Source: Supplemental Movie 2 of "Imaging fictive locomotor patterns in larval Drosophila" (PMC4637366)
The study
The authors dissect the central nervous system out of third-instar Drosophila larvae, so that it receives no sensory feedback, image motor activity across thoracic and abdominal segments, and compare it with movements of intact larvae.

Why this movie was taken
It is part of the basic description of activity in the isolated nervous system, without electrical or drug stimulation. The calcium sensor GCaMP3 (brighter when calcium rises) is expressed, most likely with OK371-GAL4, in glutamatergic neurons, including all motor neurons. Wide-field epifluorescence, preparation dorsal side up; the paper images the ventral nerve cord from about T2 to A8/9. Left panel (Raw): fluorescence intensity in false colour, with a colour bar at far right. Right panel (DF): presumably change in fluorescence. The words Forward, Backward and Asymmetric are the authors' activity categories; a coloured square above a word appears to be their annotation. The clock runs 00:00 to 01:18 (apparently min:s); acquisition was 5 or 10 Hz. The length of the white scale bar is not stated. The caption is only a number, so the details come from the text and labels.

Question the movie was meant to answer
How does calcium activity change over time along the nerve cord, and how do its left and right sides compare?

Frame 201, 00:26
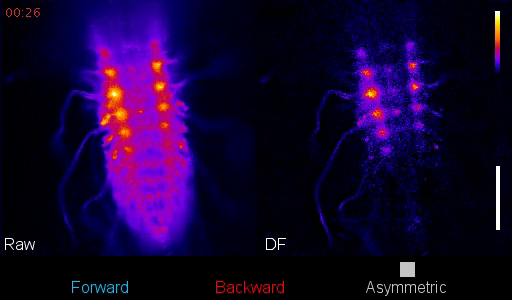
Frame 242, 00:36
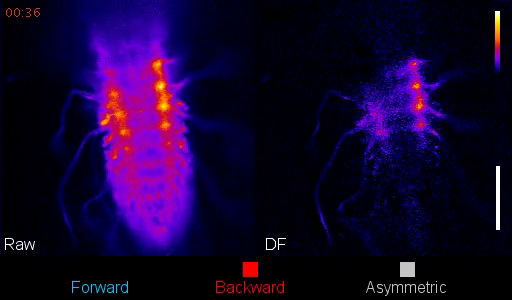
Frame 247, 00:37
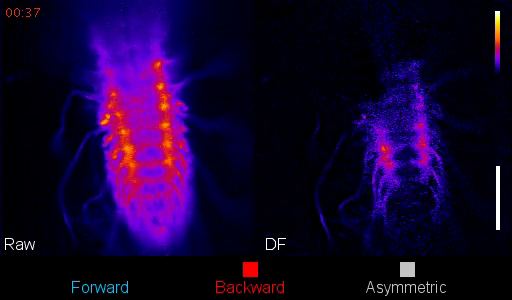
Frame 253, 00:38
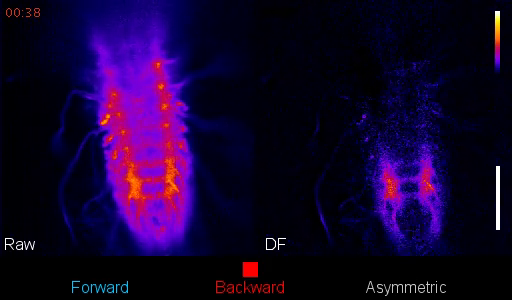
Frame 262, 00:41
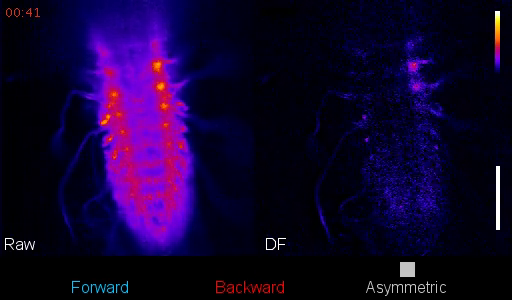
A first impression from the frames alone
Midline spots and medial bands appear only during the bilateral left-to-right handover. From about 00:26 to 00:31 segmental midline spots light between the two sides, and by 00:33 bands extend medially from the right peaks. The first left bout (frame 128) had comparably bright lateral peaks without this midline pattern, and the right-to-left switch at 00:48 lacks it too. Brightness spilling from the lateral peaks is therefore a poor explanation. The handover may recruit an extra population: unpaired median neurons, contralateral motor dendrites, or glutamatergic commissural neurons. If these couple the sides, one kind of switch may use them and another may not.

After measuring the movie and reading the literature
Midline spots mark some two-sided front-end bursts
In isolated fly larva nerve cords, spots on the midline of the front segments light up in some bursts in which both sides are active, but had no local contrast in the four one-sided bouts measured and were weak in forward waves; what the spots are, and whether they link the two sides, is untested.

When this isolated nerve cord passes from left-sided to right-sided activity, a row of small spots appears between the two sides. The spots are real. The sharpest rises from a local contrast of 0.014 in the first left bout to 0.142 at frames 207-222, against an SD of 0.005. It is about 6 pixels wide, separated from the left peak by a dim gap, and drift is at most 0.2 pixel. A fit to left and right brightness made elsewhere predicts almost none of it (0.014). In the front segment the return switch has as much simultaneous left and right calcium, yet no spot. In the two segments behind it that match is not available. Spilled light is a poor explanation for the spots, although diffuse midline brightness does follow the total.

A dedicated left-to-right switch does not survive the other movies. In S3 the row lights in 2 of 2 bilateral bouts and has no local contrast in a stronger left-only bout. In S1 it lights in 3 of 3 strong bilateral anterior bursts and weakly in 5 of 5 forward waves with equal lateral peaks (0.12-0.20 against 0.60-0.63 for the brightest spot). Over three movies that is 6 of 6 strong bilateral anterior bursts and 0 of 4 one-sided bouts. Three of the six were also used to place the measuring regions.

Several results limit the claim. Two of three left-right overlaps in S2 lack the spots, and two weaker S1 events show little or none, so overlap alone is not enough. Forward peaks in S1 are briefer than the bursts; slow build-up was not tested. The midline can stay lit as one side fades, and S1 opens with midline signal above falling lateral signal. The authors mark the S2 period as asymmetric only. That it contains a synchronous anterior burst is inference, helped by the backward wave that follows.

What the cells are, and whether they couple the sides, is untested. Spots rise with the right side in S2, and after the left in S3. Hemisection work shows anterior rhythm without midline links.

The source paper names synchronous anterior activity, and Fig. 1H appears to show medial points, but the passages found do not mention them and Figs 3-4 plot lateral regions. Figs 2, 5 and 6 were not opened. The nearest paper opened reports dorso-medial anterior structures specific to backward waves (PMC6037780). What is left as new is modest: a midline row that, in these movies, separates strong bilateral anterior bursts from one-sided bouts.

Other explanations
1. Scattered light or out-of-focus lateral neuropil. For: midline brightness follows L+R (r 0.76-0.84). Against: focal profile, failed prediction, S3 left bout, S1 forward waves. About 0.04 for the spots; perhaps 0.4 for part of the haze and medial bands (unquantified).

2. Slow accumulation: the midline elements follow any long bilateral activity, and forward waves are too brief. For: briefer S1 forward peaks, slow rise in S2 (about frames 192-213). Against: the 293-298 overlap has none, but it is short too. Untested; about 0.2.

3. Identity, all untested: medial motor neuron branches or midline-near somata (about 0.4; driver labels all motor neurons); glutamatergic interneurons (about 0.35); unpaired median neurons (about 0.2; no marker, and an abstract reports only dense-core vesicles in type II terminals).

4. Dedicated left-to-right switch circuit (first reader). For: 1 of 1 left-to-right handover in S2 has spots, and the return switch has none. Against: S1 and S3 bursts show them without that switch; no lead in time. About 0.05.

5. Movement, focus or splice: drift at most 0.2 px. About 0.01.

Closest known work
PMC6037780 (opened, passages): nearest. Isolated CNS; separates anterior bursts, backward and forward waves; reports dorso-medial structures in anterior neuromeres active specifically with backward waves. Same: a medial anterior element tied to one motor mode. Left as new: a segmental midline row in an OK371 recording, lit in strong bilateral anterior bursts and without contrast in one-sided bouts.
PMC4637366 (source, opened, passages): same movies; names synchronous anterior activity, not the row.
PMC12088524 (opened, passages): OK371-GCaMP6m anterior bursts and head sweeps resolving into backward waves; no midline signal in passages found.
PMC9018013 (opened, passages): synchronous thoracic activity after longitudinal hemisection in oxotremorine, so midline links are not strictly needed for anterior rhythm.
PMC4918770 (opened, passages): whole-CNS light sheet; no midline row found.
PMC10409504 (opened, passages): GABAergic A31c/A26f, synchronous between forward waves; different.
PMC5867341 (abstract only).

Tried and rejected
Spill of lateral light as the source of the spots. Drift, repeated frames, saturation. Linear or product dependence on L and R as sufficient: product raises spot R2 from 0.43-0.48 to about 0.75 over all frames, which counts for a link with overlap, but fails when trained outside the handover. Restriction to left-to-right handover (S1, S3). Spots leading the switch: no lead found.
First colour-bar decoding mis-assigned dark pixels and was redone.
Not run: duration-matched forward versus anterior comparison; ROIs chosen blind to event; quantifying medial bands; Figs 2, 5, 6. All 40 calls are used.

